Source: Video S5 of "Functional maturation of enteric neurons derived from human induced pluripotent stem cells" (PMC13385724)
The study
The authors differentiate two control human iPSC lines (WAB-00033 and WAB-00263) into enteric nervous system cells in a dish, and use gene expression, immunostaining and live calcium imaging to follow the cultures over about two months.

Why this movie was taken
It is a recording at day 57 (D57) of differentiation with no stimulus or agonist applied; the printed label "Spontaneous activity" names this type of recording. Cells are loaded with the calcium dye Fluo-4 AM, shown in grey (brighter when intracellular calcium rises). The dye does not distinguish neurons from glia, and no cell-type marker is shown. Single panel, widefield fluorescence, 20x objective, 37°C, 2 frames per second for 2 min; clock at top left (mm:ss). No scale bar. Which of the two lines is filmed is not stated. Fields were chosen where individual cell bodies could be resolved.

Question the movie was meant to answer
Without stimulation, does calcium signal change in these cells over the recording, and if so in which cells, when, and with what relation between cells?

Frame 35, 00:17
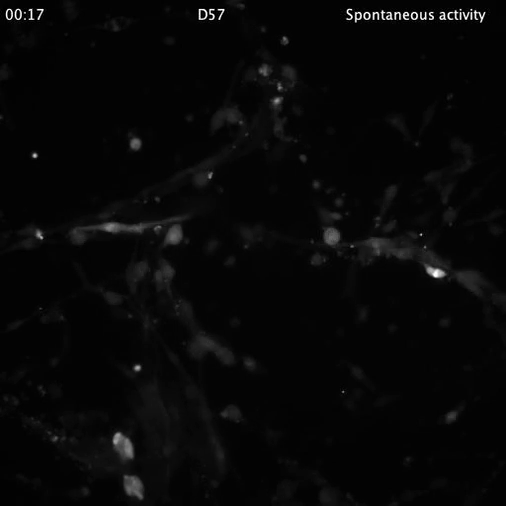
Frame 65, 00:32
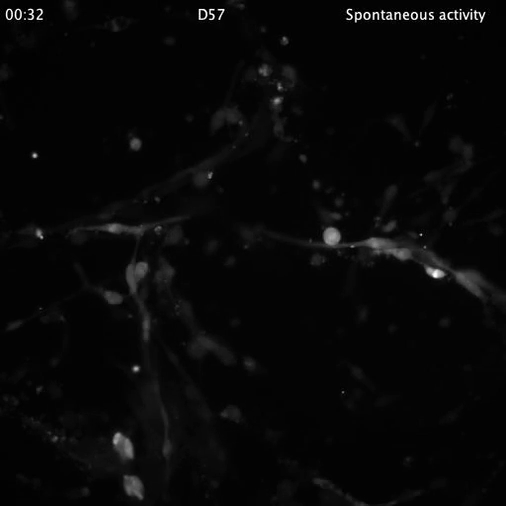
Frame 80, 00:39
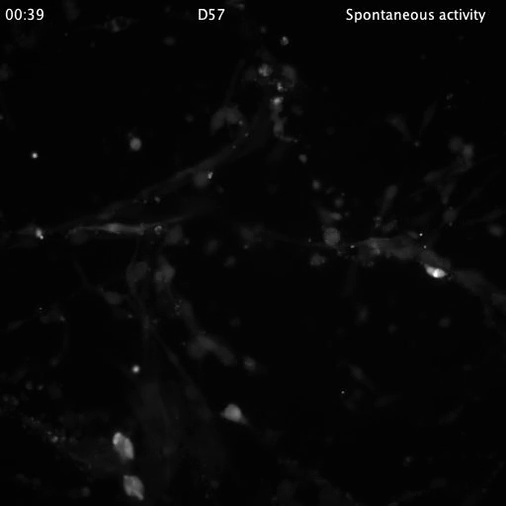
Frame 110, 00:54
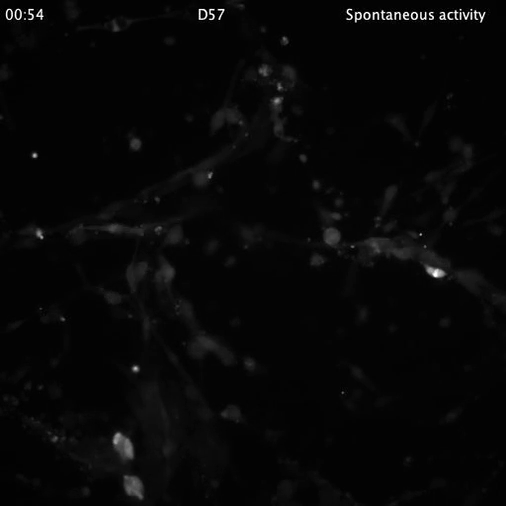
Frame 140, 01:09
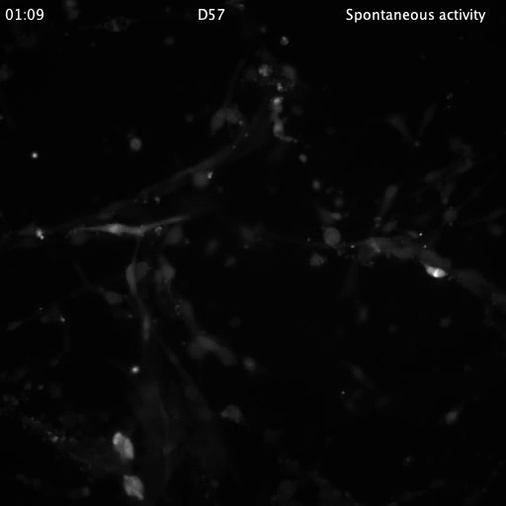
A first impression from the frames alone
Resting Fluo-4 signal seems to creep up in quiet cells while bursting dies away. Seen, by eye: several structures with no obvious bursts at the time look clearer late (from about 01:08) than in the first half minute, including the chain's elbow and the faint cell beyond it, whereas the notes measured a smooth loss of roughly a tenth in the isolated pair. Bleaching acts in the opposite direction. Inference: slow resting calcium rise, perhaps from sustained depolarization, store leak or light stress, could precede or cause loss of bursting. The notes explain the decline without considering a baseline rise.

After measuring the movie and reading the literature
Resting calcium signal creeps up in some cells
In a two-minute recording of lab-grown human gut nerve cells, the resting calcium-dye signal rose by more than a tenth at 24 of 56 measured spots, but in most cells that went silent no clear rise came first, and the cause of the rise is untested.

What is untested comes first: there is one dye, no light-dose control, no cell marker and no usable second movie (0 of 4). Calcium is therefore an inference, and so is any cause.

What is seen is a slow brightening in part of the field. Of 56 positions taken from the paper's cell map, 24 rise by more than 10%, while 14-16 fall by as much. Four of the five named structures rise: the small cell under the right-hand strand by 35%, the oblique soma by 19%, the diagonal process by 13-31% and the chain elbow by 16% from its post-burst level, although the elbow ends 5% below its early between-burst floor. The faint cell beyond the chain gains 3%. Two bright inert-looking objects fade by 13% and 18%, so bleaching hides some of the rise.

Opposite changes in neighbours, flat background and negligible drift exclude a display change. A focus shift big enough for the chain would have brightened debris, which dimmed; small local height changes remain possible. Peak heights help less than I first argued: in five of eight firing spots they fall no more than bleaching predicts, so extra active dye is not excluded. I put a mostly calcium origin at 0.55.

The link to silence is weak. One of six units that stopped rose more than 10% beforehand, or two of six after bleaching correction. The chain and round cell reach their lowest floor after their last burst and climb later. Three of four units still firing at the end also rose, and across ten units rise does not predict stopping (rho +0.44, p=0.20). Against this reading, chain troughs do climb slightly during its last bursts, perhaps through incomplete decay. Ten units cannot exclude a link.

The paper plots the creep in Fig 4C without comment in the passages I read. Its network uses absolute correlations, so trends can count as connections. Published hubs 31 and 38 rank 1-5 in my raw version and 18-54 once slow trends are filtered out. This concerns two of seven hubs; I recovered only three of seven overall, and linear detrending displaced bursting hubs too.

Slow calcium waves in human neurons, dye-related loss of firing, light damage in gut organoids and trend-driven connections are known. What remains is a new case in enteric cultures and a caution for reading Fig 4. Raw traces, detrended networks, a ratiometric dye and interrupted light would decide it.

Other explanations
Focus shift (about 0.12): a simulated refocus lifting the chain-elbow centre 13% also lifts the upper-left bright object 34%, debris 51% and bright pair 4%; all three fell. Local height change in small cells is not excluded: the below-strand cell moved about 0.7 px per axis, its disc-sum gain (12%) is less than its centre gain (35%), and sharpness changes were mixed.
Continued dye de-esterification (about 0.18): raises F without calcium; weakened in 3 of 8 firing ROIs, not in the other 5, untested in silent cells.
Neighbour spill-over (about 0.05): outer rings change 0-15% (up to 49% near the right-hand cells).
Display scaling or background (about 0.02): opposite-sign changes, flat background.
Recovery from a post-burst undershoot, a form of the calcium reading: fits chain and round cell, cannot explain cells quiet from the start.
Light or dye stress as common cause of rise and run-down: plausible, untested.

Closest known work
Nearest opened: PMC7642238 (passages): human stem-cell neurons with Fluo-4 AM, where slow-rising calcium waves and fast spikes are recognised classes; also blue-light toxicity over hours. Left as new here: the same kind of slow rise in an enteric culture, its timing against the end of bursting, and its possible weight in a published network. Differs: not enteric; no link to run-down in the passages read.
PMC2835761 (passages): fluo-4 loading slows and stops rat SCN firing within about 150 s. Differs: patch-pipette loading, hyperpolarisation, no creep in quiet neighbours.
PMC11941024 (passages): non-stationary series create spurious functional connections; air-transport data.
PMC11567556 (passages): light-dose-dependent damage in intestinal enteroids over 600 scans; epithelium, gene expression and function, no calcium baseline measured in the passages read. It cites reports of light-induced calcium rises that I did not open.
PMC13385724 (source, opened): plots the drift, does not discuss it.

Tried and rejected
Drift, duplicate frames, saturation, global scaling and background: rejected. Focus: simulated, mostly rejected. Falling spike peaks as evidence against added dye: withdrawn for 5 of 8 ROIs, where the drop is within bleaching. Baseline rise predicting silence: 1 of 6 raw, 2 of 6 corrected, not supported. Other movies as controls: unsuitable. Rebuilding the Fig 4B hub list: failed beyond 3 of 7. Eight searches in checks and before: no direct match in enteric cultures; the search covers titles and abstracts only.

